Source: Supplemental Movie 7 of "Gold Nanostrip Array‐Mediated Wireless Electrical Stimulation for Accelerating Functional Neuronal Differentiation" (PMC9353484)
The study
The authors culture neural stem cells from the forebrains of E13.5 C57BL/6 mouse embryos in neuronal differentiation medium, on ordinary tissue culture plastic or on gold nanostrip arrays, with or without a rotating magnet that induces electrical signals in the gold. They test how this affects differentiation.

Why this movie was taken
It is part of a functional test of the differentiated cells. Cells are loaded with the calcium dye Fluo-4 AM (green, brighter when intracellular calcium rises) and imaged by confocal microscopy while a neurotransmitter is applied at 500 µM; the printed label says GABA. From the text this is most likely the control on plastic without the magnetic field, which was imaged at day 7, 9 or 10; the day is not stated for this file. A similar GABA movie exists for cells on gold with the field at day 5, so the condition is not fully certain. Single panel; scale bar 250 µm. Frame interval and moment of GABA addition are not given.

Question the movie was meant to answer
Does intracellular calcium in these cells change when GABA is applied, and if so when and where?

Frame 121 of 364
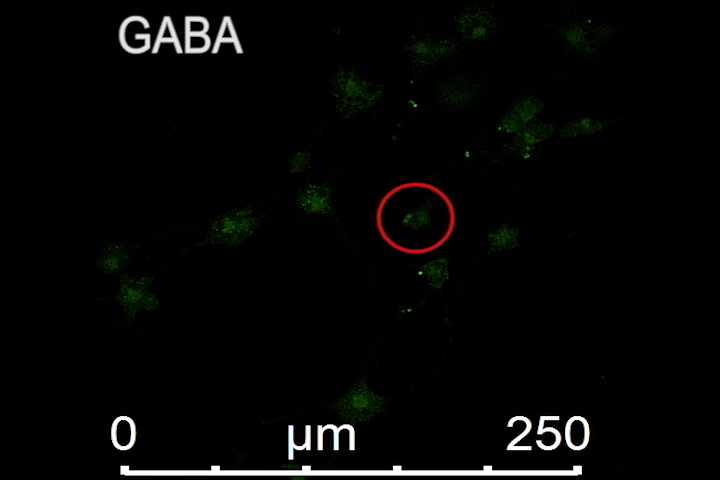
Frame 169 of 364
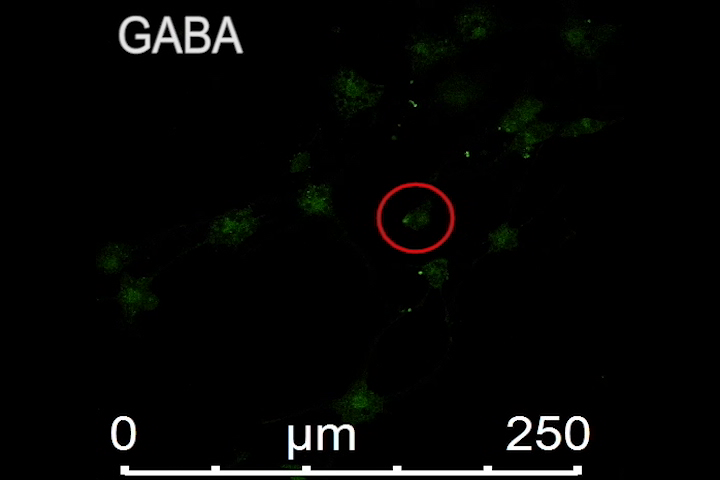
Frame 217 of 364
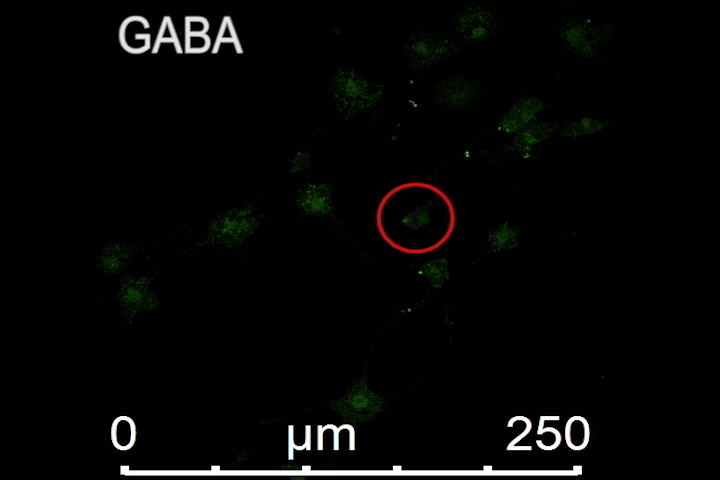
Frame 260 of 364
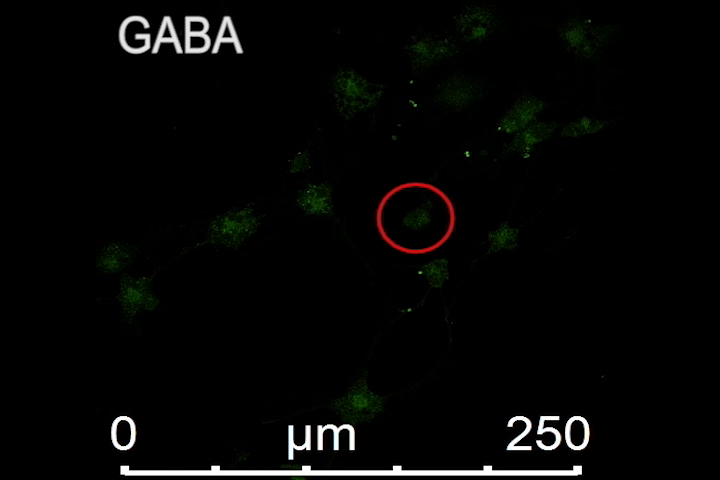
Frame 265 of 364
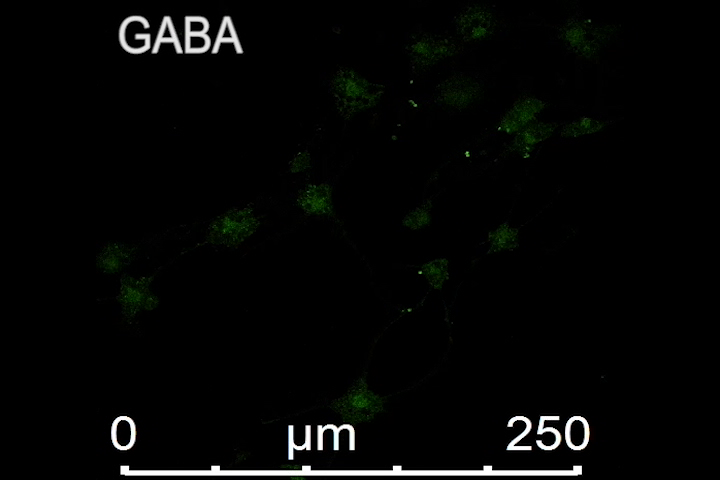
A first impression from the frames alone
One soma pole lights in two places about 3 µm apart, hands over from flank to tip, then returns to rest without filling the cell. Frames show: a flank point brightens at 93–97, a tip point joins by 121 and dominates by about 133–169, and both are gone by 260, while the soma centre stays near rest. Known: GABA-A depolarisation would reach all of a 15 µm soma almost at once, so a calcium response limited to one pole needs clustered channels or a local store, sustained for many frames. Inference: sequential local calcium sites, or dye-filled compartments moving through the confocal plane. This is the only distinct reversible event among about seventeen cells and is probably the authors' response of interest, so its nature decides what the movie can claim.

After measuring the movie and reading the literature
GABA "response" lights only one cell edge
In the one cell ringed as responding to GABA, only one edge lights up, first at its side and then at its tip about 3 µm away, while the rest of the cell hardly changes; whether this is calcium or bright material shifting in the cell cannot be told from this movie.

What cannot be decided comes first: without a calcium-insensitive dye, z-stack, vehicle or blocker, neither calcium nor a causal role of GABA can be shown. This is one event in 1 of 16 segmented cells or cell groups.

The event itself is real. The flank of the ringed soma begins to brighten at frame 93, the tip joins at 107-121 and dominates from about 141, and both are gone by 265. It far exceeds pre-event noise, is unsaturated and is not lateral drift. Both sites are lit together at 121-131, about 3.5 µm apart with a partly filled bridge: an overlapping hand-over.

It is strikingly local. The pole reaches 2.24 times baseline, the rest of the soma at most 1.08. A fifth of the pixels carry 76% of the rise, against 29-31% in 5 of 5 responding somata in Movies 4 and 5; a Movie 6 cluster cell is intermediate at 48%. A whole-cell calcium rise, as expected when GABA depolarises an immature neuron (established knowledge), is not what this cell shows.

The ending needs correcting. The pole falls to about 0.70 of baseline, within the lowest 1% of cell patches, while the rest of the cell recovers. In Movie 6, the same field under ACh, the pole resembles its post-event state and does not light again. This suggests a lasting local rearrangement, so I favour physical movement at the pole, by the margin or by dye-filled material, at about 55%; fixed calcium sites remain close at 38%. Two lines across the edge suggested bulging and retraction, but other cells' edges often shift as much, and only 1 of 4 pole rays shows retraction beyond the 1st percentile on both measures. Two of the 15 other cells also brighten steadily, so focus is not perfectly stable. Black clipping may exaggerate the undershoot. Known relatives are somatic calcium sparks in neurons and calcium in cancer-cell blebs.

The paper counts this cell as a day-10 GABA response. Figure S17 plots a rise to about 1.7 and its inset shows the bright left pole, but text and caption ignore place, order and aftermath. The whole soma in the movie reaches only 1.34. S17's labels are opposite to the cells ringed in Movies 6 and 7. Methods give no vehicle control or cell count.

For readers, the value is caution: in this movie the evidence that control cells respond to GABA is one edge of one cell. Two-dye z-stacks with vehicle and bicuculline would decide.

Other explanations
1. Local calcium at two fixed sites without movement (channel clusters or store release), about 38%. For: two fixed peaks, abrupt onset, calcium dye, edge movement not established; local calcium sparks occur in somata of cultured hippocampal neurons (PMC6839919). Against: those sparks are described as spreading under 2 µm and were filmed at tens of Hz, while this event spans about 160 of 364 frames (about 5 s if 30 frames/s); the pole ends below baseline.
2. Whole-soma calcium entry after GABA-A depolarisation, about 3%. Against: rest of soma 1.08 at most; the same measure finds whole-soma rises in 5 of 5 somata of Movies 4 and 5.
3. Codec, lateral drift, saturation, splice or uniform focus change, about 4%. Against: many successive updates change, drift 0.15 px or less, maximum 111, rest of the same soma steady. A slow focus change is likely present (2 cells brighten) but does not itself make a reversible event at one pole.

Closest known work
Nearest for the event: PMC9353484 (opened: calcium passages, full calcium Methods, Figures 4, S16, S17): same event, plotted as a cell-body response. Left as new: confinement to one pole, flank-to-tip order, end below baseline.
Nearest for mechanism: PMC6839919 (opened in passages): local somatic calcium sparks at Kv2.1/L-type/RyR junctions in cultured hippocampal neurons; spontaneous, smaller, no GABA in passages read. PMC7817837 (opened in passages): calcium rise restricted to expanding blebs; DLD1 cancer cells, with a red control protein. PMC13083957 (opened in passages): follow-up with CaMKII.
PMC7084234 and PMC3904109 (opened in passages): GABA-A and calcium in immature granule cells and SVZ cells, measured per cell.
PMC13538037 (not opened, abstract opening only): soma-initiated actin program in neuronal polarisation.
Eight searches of open titles and abstracts found no GABA-evoked flank-to-tip signal at one soma pole; this does not show absence.

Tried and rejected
Membrane bulge as an established finding: dropped after the null on 455 rays, although two lines with blur and dimming simulations had favoured it. "All other cells flat": dropped, 2 of 15 brighten steadily. Whole-soma response, lateral drift, saturation: rejected. Single spot sliding along the edge: both peaks coexist. Same pole event under ACh in Movie 6: absent. Frame rate: unresolved. A Movie 5 F/F0 of 108 (cell 2) comes from a near-zero baseline and is not used. The ray test is coarse: rays along processes and an off-target ray at 300-315 degrees in the ringed cell give large false shifts, so it weakens the bulge without excluding it.

